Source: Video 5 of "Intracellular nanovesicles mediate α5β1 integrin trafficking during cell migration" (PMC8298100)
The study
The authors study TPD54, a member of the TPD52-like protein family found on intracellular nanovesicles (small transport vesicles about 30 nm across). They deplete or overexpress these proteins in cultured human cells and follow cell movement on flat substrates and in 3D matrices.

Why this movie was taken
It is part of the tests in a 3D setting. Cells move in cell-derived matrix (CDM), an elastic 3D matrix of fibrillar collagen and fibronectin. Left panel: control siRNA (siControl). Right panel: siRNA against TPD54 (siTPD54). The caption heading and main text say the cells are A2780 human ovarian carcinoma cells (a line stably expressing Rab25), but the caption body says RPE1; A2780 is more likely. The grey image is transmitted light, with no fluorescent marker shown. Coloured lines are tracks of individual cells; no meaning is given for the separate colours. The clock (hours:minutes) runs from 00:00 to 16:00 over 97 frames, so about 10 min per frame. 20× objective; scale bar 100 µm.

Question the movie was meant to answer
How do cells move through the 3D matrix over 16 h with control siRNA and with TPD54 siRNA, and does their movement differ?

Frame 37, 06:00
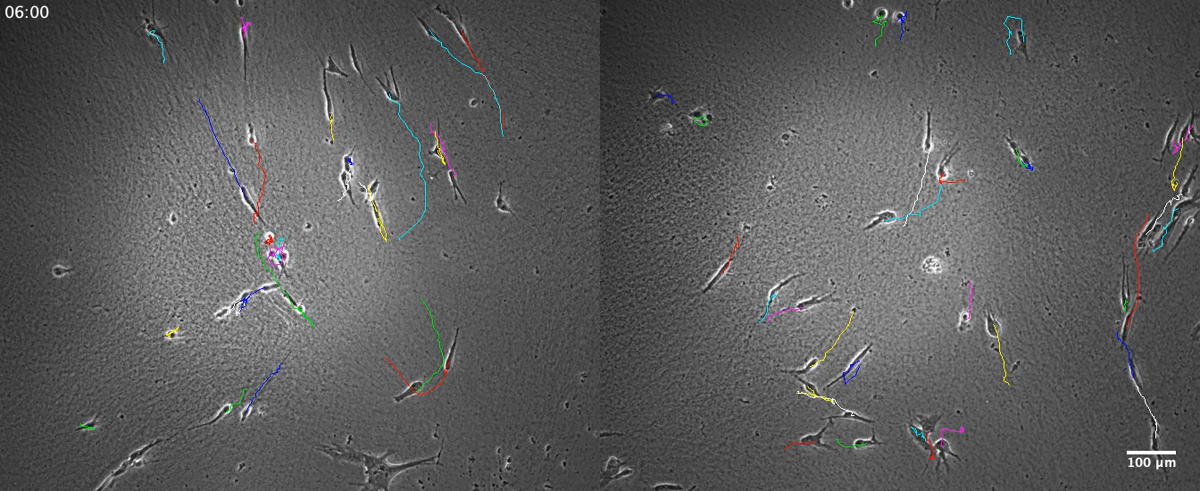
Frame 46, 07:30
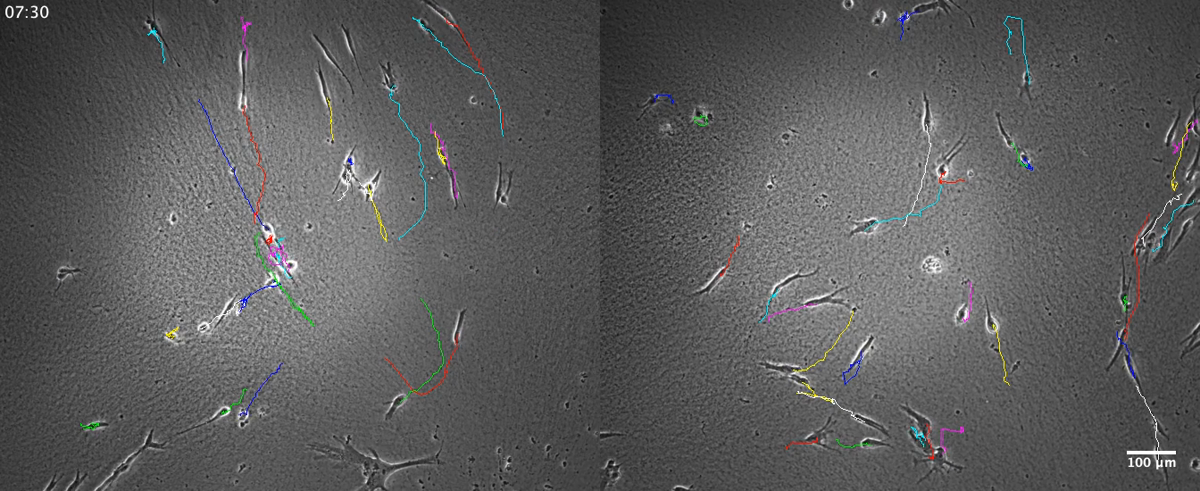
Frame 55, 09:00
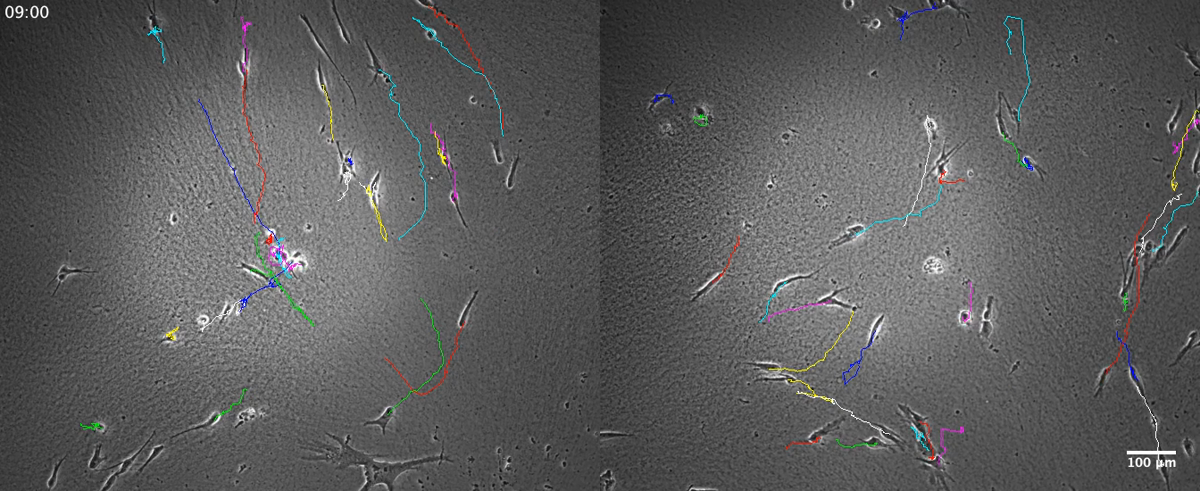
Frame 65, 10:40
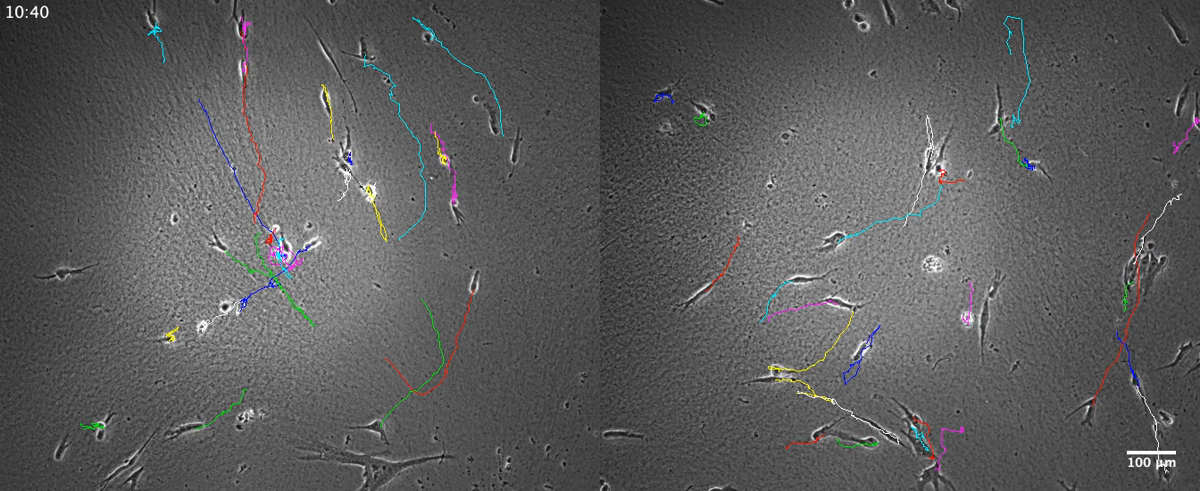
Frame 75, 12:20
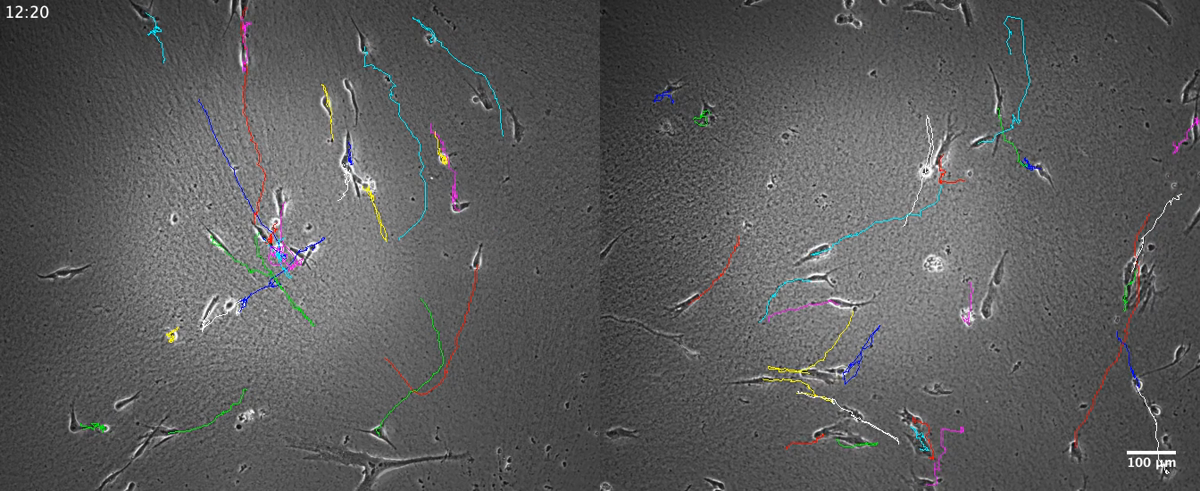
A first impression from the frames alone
Small dark bodies sit on migration paths after the control cells have moved on. Frames: at least three control paths carry a small dark body that keeps its place for hours. The clearest is on the straight path into the cluster. It is apparent just behind the cell from about frames 31-36 and is still there at the end. Known: migrating cells can leave retraction fibres, migrasomes or torn-off rear fragments when rear adhesions do not release. Inference: these may be rear remnants, which would show that adhesion release is incomplete in this matrix and could leave cues for later cells. Pre-existing debris is the main alternative, because the contact sheets do not firmly show that each spot was empty before the cell came.

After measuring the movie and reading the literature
Moving cancer cells sometimes leave pieces behind
Some cancer cells crawling through a matrix leave a small dark lump behind; of ten such lumps found, two were clearly a side arm that came away and shrank into a ball, four probably were, and four came off the back of the cell.

The first reader saw small dark bodies on control paths and asked whether they were torn-off rear remnants or old debris. What the movie cannot test comes first: severing, adhesion failure, contents and any effect on later cells all need markers and faster frames, and I did not count how often branches retract normally.

Two of the three sites hold up. On the straight path (A) the ground is bare at frames 1-5, a cell arrives, and a body is separate from it by frames 32-34 and remains to the end. On the upper path two bodies come off the trailing end on ground that was bare. The third site is covered by the cell at frame 1 and cannot be tested. Drift is under 1 px. The automatic blob signal separates before from after at C1 but not at A or C2, which rest on the images.

A by-eye search of both fields gave ten left bodies, eight control and two siTPD54, with bare ground first in seven. Two of ten are clearly a losing branch: the cell slides on, and the branch shortens from 27 to 7.5 px in an hour, or from 31 to 5 px in 50 min. Both are in the siTPD54 field. Four more, in control, probably follow a second strand. Four, also in control, come off the trailing end, as the reader proposed. So branch shedding occurs, but it is not established as the main route, nor clearly shown in control cells. One body drifts and fades.

Debris is a real confounder. Many bodies are there from the start, and some appear with no cell. Enrichment on cell paths was not shown, because the cell mask was inadequate. Debris does not explain the two strand-to-ball sequences. Migrasomes are smaller (0.5-3 µm) than the apparent 4-8 µm, but halos and coarse pixels limit that test. One RPE1 cell in Video 4 may do the same on a flat surface.

The paper reports speed only for this assay. The nearest paper opened shows dendritic cells rupturing between protrusions when microtubules or Lfc are lost; A2780-Rab25 cells need CLIC3 to release their rear. What remains new is a modest extension to this cell type and matrix. Membrane and nuclear labels at 1-min frames, with branches that retract counted against branches that detach in matched fields, would decide it.

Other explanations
1. Pre-existing debris. For: common in both fields, and (997,350) is such a case. Against: bare ground first in 7 of 10. About 3% for those 7; open for site B and for the other 3, though (971,175) is seen to form from a strand.
2. Floating debris that settles, or a carried particle that is dropped. For: bodies do appear with no cell, and (478,94) drifts. Against: strand-to-ball sequences in 2 of 10; no particle seen on cell A at frames 4-27. About 10% for a typical body.
3. Migrasomes or broken retraction fibres. For: left by moving cells. Against: 0.5-3 µm and hours to form, against an apparent 4-8 µm and under an hour in the two clear cases. About 10%, and higher for the trailing-end cases, since halo and pixel size can inflate small objects.
4. A bleb on an unseen tether. Not excluded in early frames; unlikely after hours. About 10%.
5. Overlay, drift or frame artefact. Excluded for C1 and C2, which remain at frames 90-97 after the track line is gone.
The rivals overlap and do not sum to one.

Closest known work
Nearest: PMC7265309 (opened). Dendritic cells with competing protrusions rupture when microtubules or Lfc are lost. Same: a branched cell loses coherence. Differs: immune cells under drug or gene loss, motile pieces; in its path-choice video rupture was seen only in drug-treated cells. Since both clear branch cases here are in siTPD54 cells, the contrast with unperturbed cells does not hold. What is left as new is only the cell type, the matrix and the small remnant that stays.
PMC3507630 (opened): A2780-Rab25 on CDM need CLIC3 to release the rear. Same cells and matrix; reports pausing, and no left body appeared in the passages searched.
PMC6863396 (opened): rear retraction of A2780 in CDM; no shed fragments in the passages searched.
PMC11473597 (opened): migrasomes on retraction fibres, smaller.
PMC5893312 (opened): branched 3D protrusions; no relevant hit.
PMC9091308 and PMC12757058: search result only, not opened.

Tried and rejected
Automated census: it found C1 and several other cases, but body A is missing from its listed output and most hits were rounded live cells, protrusion tips or texture; its counts are not used as rates. On-path against off-path enrichment was tried and dropped, because the mask missed cells in the dark corners; as computed it gave no support (new hits on the mask 11 of 39 control, 9 of 22 siTPD54). Pick-up of debris by the cell at (868,348) was dropped after a closer look. Not done for lack of calls: blinded recount, count of branches that retract normally, rate per distance travelled. Corrected from the first version: branches as the main route, the words about unperturbed cells, the number of searches (eight), and the C1 range (25-33).

